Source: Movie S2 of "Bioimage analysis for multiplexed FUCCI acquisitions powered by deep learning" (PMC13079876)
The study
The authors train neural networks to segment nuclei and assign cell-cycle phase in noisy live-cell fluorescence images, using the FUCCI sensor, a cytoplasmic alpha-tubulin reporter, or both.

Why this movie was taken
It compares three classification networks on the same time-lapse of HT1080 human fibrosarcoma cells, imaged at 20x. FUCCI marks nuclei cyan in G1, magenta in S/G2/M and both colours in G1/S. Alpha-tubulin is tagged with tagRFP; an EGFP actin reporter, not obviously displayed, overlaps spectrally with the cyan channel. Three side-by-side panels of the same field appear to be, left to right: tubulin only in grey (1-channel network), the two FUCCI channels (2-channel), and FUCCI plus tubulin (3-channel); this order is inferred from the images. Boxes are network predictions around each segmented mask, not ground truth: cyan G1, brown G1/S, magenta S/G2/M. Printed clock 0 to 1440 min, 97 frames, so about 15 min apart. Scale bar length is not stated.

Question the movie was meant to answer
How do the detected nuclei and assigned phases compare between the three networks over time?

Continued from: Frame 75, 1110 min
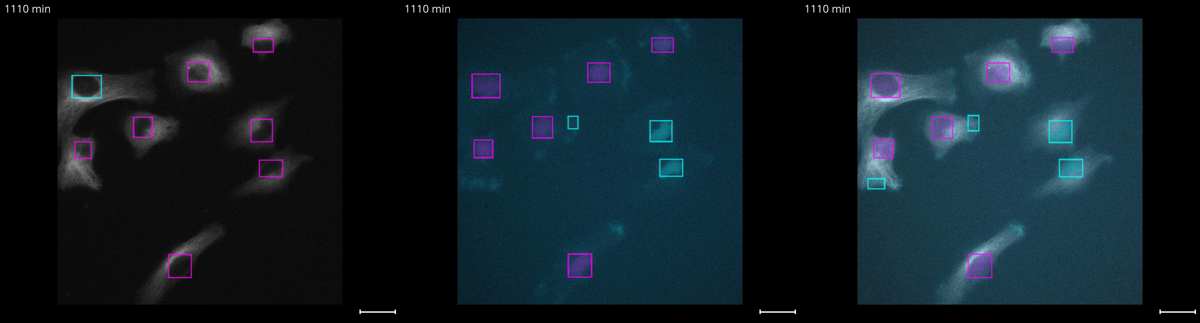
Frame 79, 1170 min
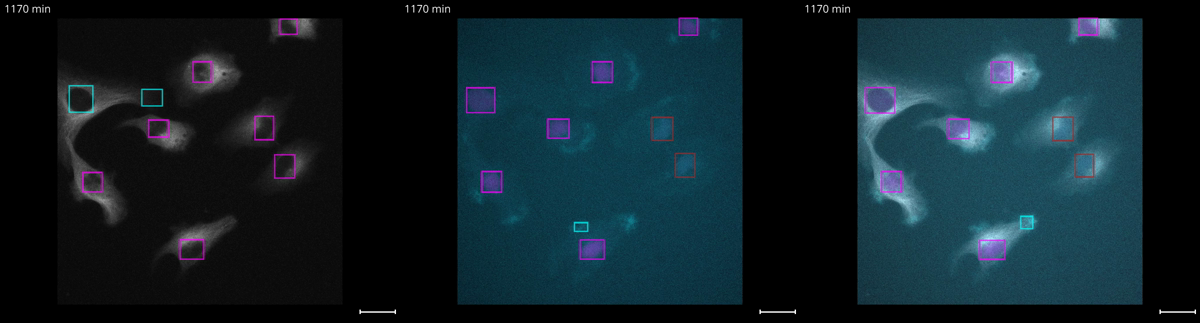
The central cell's two daughters start the G1/S transition, about 4.5 h after mitotic exit, similar to the older daughters' timing. S/G2/M reporter appears in both nuclei from about 1140 min, and their G1 reporter falls by more than half by 1170 although background in that channel rises. The three-channel network calls both G1/S from 1155, and the FUCCI-only network agrees at 1170 after briefly calling one S/G2/M. The signals are weak, but the two move in opposite directions in both sisters together, so Geminin accumulation with Cdt1-fragment loss is likely.

The lowest cell reverses its migration. Its upper process thins by 1125, but a broad protrusion re-forms there by 1140; the nucleus then advances the same way while the opposite end narrows to a tail by 1155 and mostly retracts. This probably reflects renewed Rac-driven actin protrusion, with rear contraction following. The cell below the spread cell pushes out a shifting ruffle and stays in contact with a narrow arm that runs down from the spread cell.

The other nuclei stay S/G2/M in both FUCCI networks. Tubulin alone still calls the spread cell G1 and adds a G1 box on its nucleus-free arm.

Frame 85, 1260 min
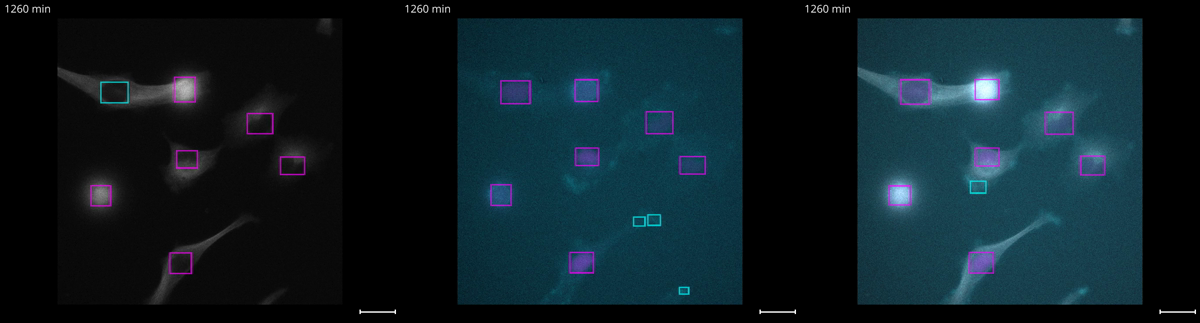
Two S/G2/M cells enter mitosis almost together: the left daughter, below the spread cell, and the former middle daughter, now the upper cell by the spread cell's long arm. They are sisters, both born from the elongated cell around 480 min, so they return to mitosis nearly in step about 13 h later. The upper cell shows bright tubulin foci over its nucleus at 1230 min, probably prophase centrosomes, and is round by 1245. The lower one still has a tail at 1245 and is a sphere by 1260. Neither has cleaved. Their S/G2/M signal drops as they round and then holds from 1245 to 1260, which fits release from the nucleus at envelope breakdown better than APC/C activity. As the upper cell rounds, its contact with one of the former upper sisters, now the middle cell, is drawn into a fine strand, probably a retraction fibre, gone by 1260.

The spread cell withdraws its lower arm and its nucleus advances into the long one, polarising while still S/G2/M.

The central cell's daughters continue into S phase: G1 reporter is nearly gone by 1200 while S/G2/M signal slowly rises. FUCCI-only calls both S/G2/M from 1185, and the three-channel network agrees from 1230 after returning one to G1, which the reporters do not support.

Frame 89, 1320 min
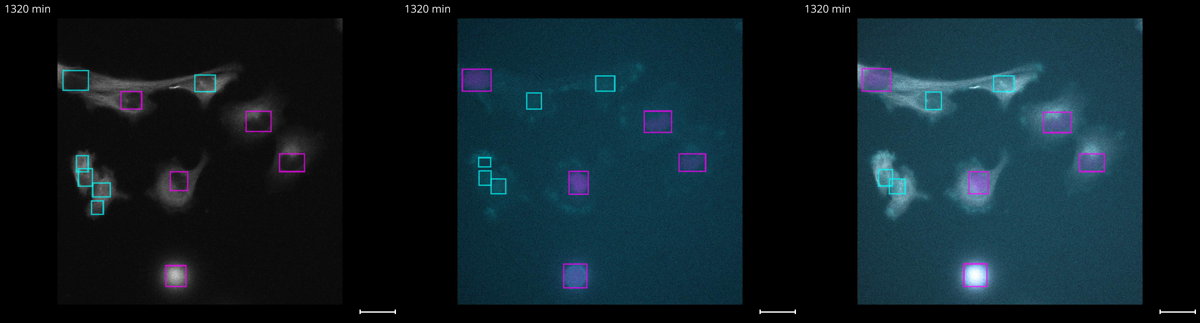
The two rounded cells leave mitosis while the lowest cell enters it. The upper sphere has cleaved by 1275 min, within about 30 min of rounding, and its S/G2/M reporter is gone when two bodies appear. The left-hand cell loses its reporter while still one sphere at 1275, then elongates by 1290, so APC/C probably destroyed Geminin before cleavage was visible. Its two daughters look like one mass at 1305 and are distinct by 1320, probably after overlapping.

The upper daughters spread along the spread cell's arm. A short, bright tubulin rod points from one sister towards the other at 1305 and projects from the first with no visible connection at 1320, probably midbody-bridge microtubules that have detached on one side or continue too thinly to see.

The lowest cell shortens around bright tubulin foci at 1290, probably centrosomes, and is a sphere by 1305. It stays single and reporter-positive at 1320, about 7.5 h after its S/G2/M call, close to the central cell's timing.

The FUCCI networks mostly call the new daughters G1 without evident Cdt1 reporter; the three-channel network misses or merges some. Tubulin alone now calls several G1 but oversegments the left pair.

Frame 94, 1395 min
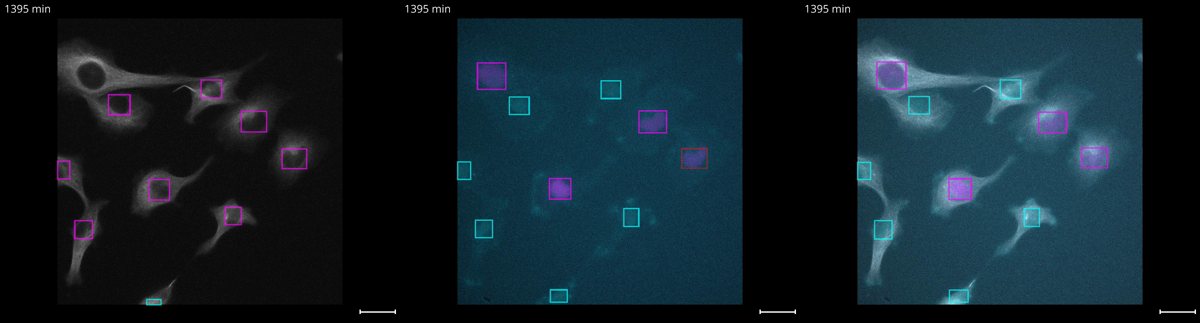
The lowest cell completes mitosis. It is two touching bodies by 1335 min, within about 30 min of rounding, and its S/G2/M reporter is gone when they appear, consistent with APC/C clearing Geminin. A bright tubulin focus lies between the sisters at 1350, probably the midbody. They then elongate and crawl apart, joined by a long process at 1380 that is drawn out to a very faint filament by 1395. A connection is still visible, so the intercellular bridge is probably uncut an hour after cleavage.

The left-hand sisters separate too, but a process still links them at 1395, so their bridge may also be intact. The upper sisters spread apart, one keeping a bent, bright tubulin rod that is probably a midbody-bridge remnant.

The spread cell's large nucleus and the middle cell's stay S/G2/M, without rounding. FUCCI-only's late G1/S call on one central daughter has no convincing return of G1 reporter behind it. Both FUCCI networks call the new daughters G1, mostly on Geminin loss; tubulin alone reverts most to S/G2/M and misses the spread nucleus at 1395.

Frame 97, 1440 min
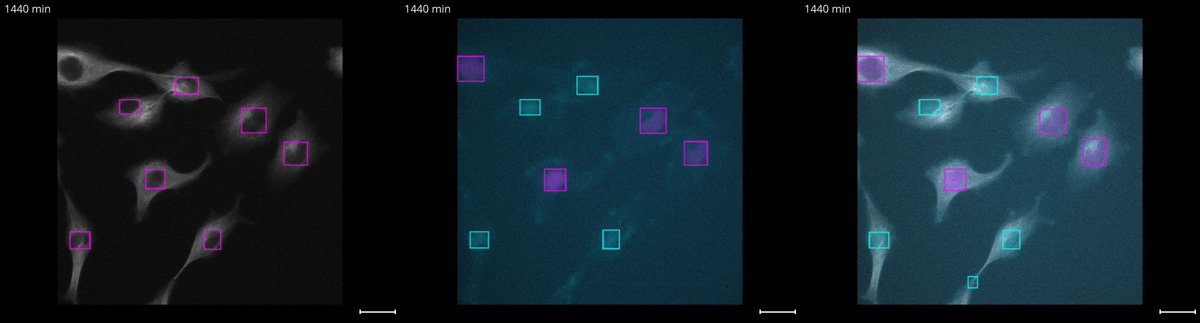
The newly born cells are in early G1, and several sister pairs are still physically linked. The upper sisters crawl back together: the bent tubulin rod, which looks free-ended through 1410 min, spans to the other sister by 1425, and they touch by 1440 with bright microtubule bundles on the joining side. Either a bridge was never cut or they have re-adhered. The lowest cell's daughters remain joined by a continuous process carrying a short, bright tubulin segment, probably the midbody bridge, visible through 1440, about 105 min after cleavage. The left-hand pair's bridge cannot be followed once one sister leaves.

The newborns' nuclei are faint in the G1-reporter channel but stand out from their cytoplasm, and the upper sisters' signal rises towards 1440, so the Cdt1 fragment is probably starting to accumulate. The spread cell moves outward as its arm thins, and the middle cell extends a lower process; both keep S/G2/M nuclei without rounding. FUCCI-only returns the central daughter to S/G2/M, confirming that its G1/S call was transient. Tubulin alone still labels the newborns S/G2/M at 1440, so FUCCI alone registers their mitotic exit.

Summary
FUCCI reports two opposing degradation programmes: the Cdt1 fragment is destroyed in S phase, and Geminin is destroyed by APC/C from late mitosis through G1. Tubulin shows cell shape, spindle poles and bridges. The G1 reporter does not return before mitosis, which fits the original SCF-sensitive design better than the CUL4-sensitive one (PMC10958192).

The central cell followed nearly this whole sequence. It was in G1 at 0 min, mixed by 120 and S/G2/M by 345; it rounded by 810, lost Geminin by 885, and its two daughters were clear by 975. Four neighbours divided between about 345 and 555 min. In the seven other mitoses seen, Geminin was lost within about 45 min of rounding, at or before visible cleavage.

Several daughters became mixed around 720 to 795 min and S/G2/M by 855. Three of them, two of which are sisters, divided between about 1275 and 1335, giving complete cycles of roughly 13 to 14 h. The spread cell began to accumulate Geminin around 700 to 750 min, lost its G1 reporter by about 1050 and had not divided by 1440. Between divisions, the cells migrated, respread and stretched thin bridges or tethers.

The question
The movie answers this partly. The tubulin-only network finds most cells but calls most interphase nuclei S/G2/M, including G1 daughters at 660 min and newborns at 1440. It also calls the Geminin-positive spread cell G1 at 1110 and misses it at 1440.

The two FUCCI networks largely agree and follow the central cell's transitions at 120, 345 and 885 min. Reporter brightness supports their G1/S calls on the older daughters and on the spread cell from 735. FUCCI-only marks many cell-free spots, mostly between 540 and 795 min when background in the S/G2/M channel is high: at least 180 over the movie, against fewer than 20 for the three-channel network by the same count. Nearly all of the latter sit on one faint, motionless body. Adding tubulin does not remove every error: the three-channel network misses the newborn cluster at 420 and a mitotic sphere at 465, and marks a process at 1440. Without ground truth, and with faint early-G1 reporter and shifting background, the movie cannot give accuracies.

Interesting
1. G1 length varied widely. The spread cell, with a large nucleus and the brightest Cdt1 reporter, showed no Geminin for at least 11.5 h, against roughly 4 to 6.5 h in the daughters followed from birth. Inherited DNA damage, p21, polyploidy or a spell of quiescence could explain this; in mouse immune cells, high Cdt1-reporter intensity marks quiescent G0 (PMC3774768). I am confident of the delay, not of its cause. A CDK2 activity sensor, p21 and 53BP1 staining and DNA content would test it. The two upper sisters also differed: Geminin began to rise within about an hour in both, but they lost the Cdt1 fragment about 90 min apart.

2. The central cell took 60 to 90 min from rounding to Geminin loss, longer than all seven other mitoses, while it lay against or over a neighbour. Delayed chromosome alignment or crowding could contribute. The delay is clear, but it is one cell, so confidence in a cause is low. Labelled histone, faster z-stacks and checkpoint inhibition would help.

3. Sisters separated and then came back together (735 to 765 and 1425 to 1440 min). Either uncut bridges tethered them or they re-adhered. Another pair stayed joined by a continuous bridge about 105 min after cleavage, so a persisting tether is plausible. I am fairly sure of the reunions and unsure which explanation holds. Midbody and ESCRT-III markers, photoactivatable cytoplasmic dye and laser cutting of the strand could distinguish them.

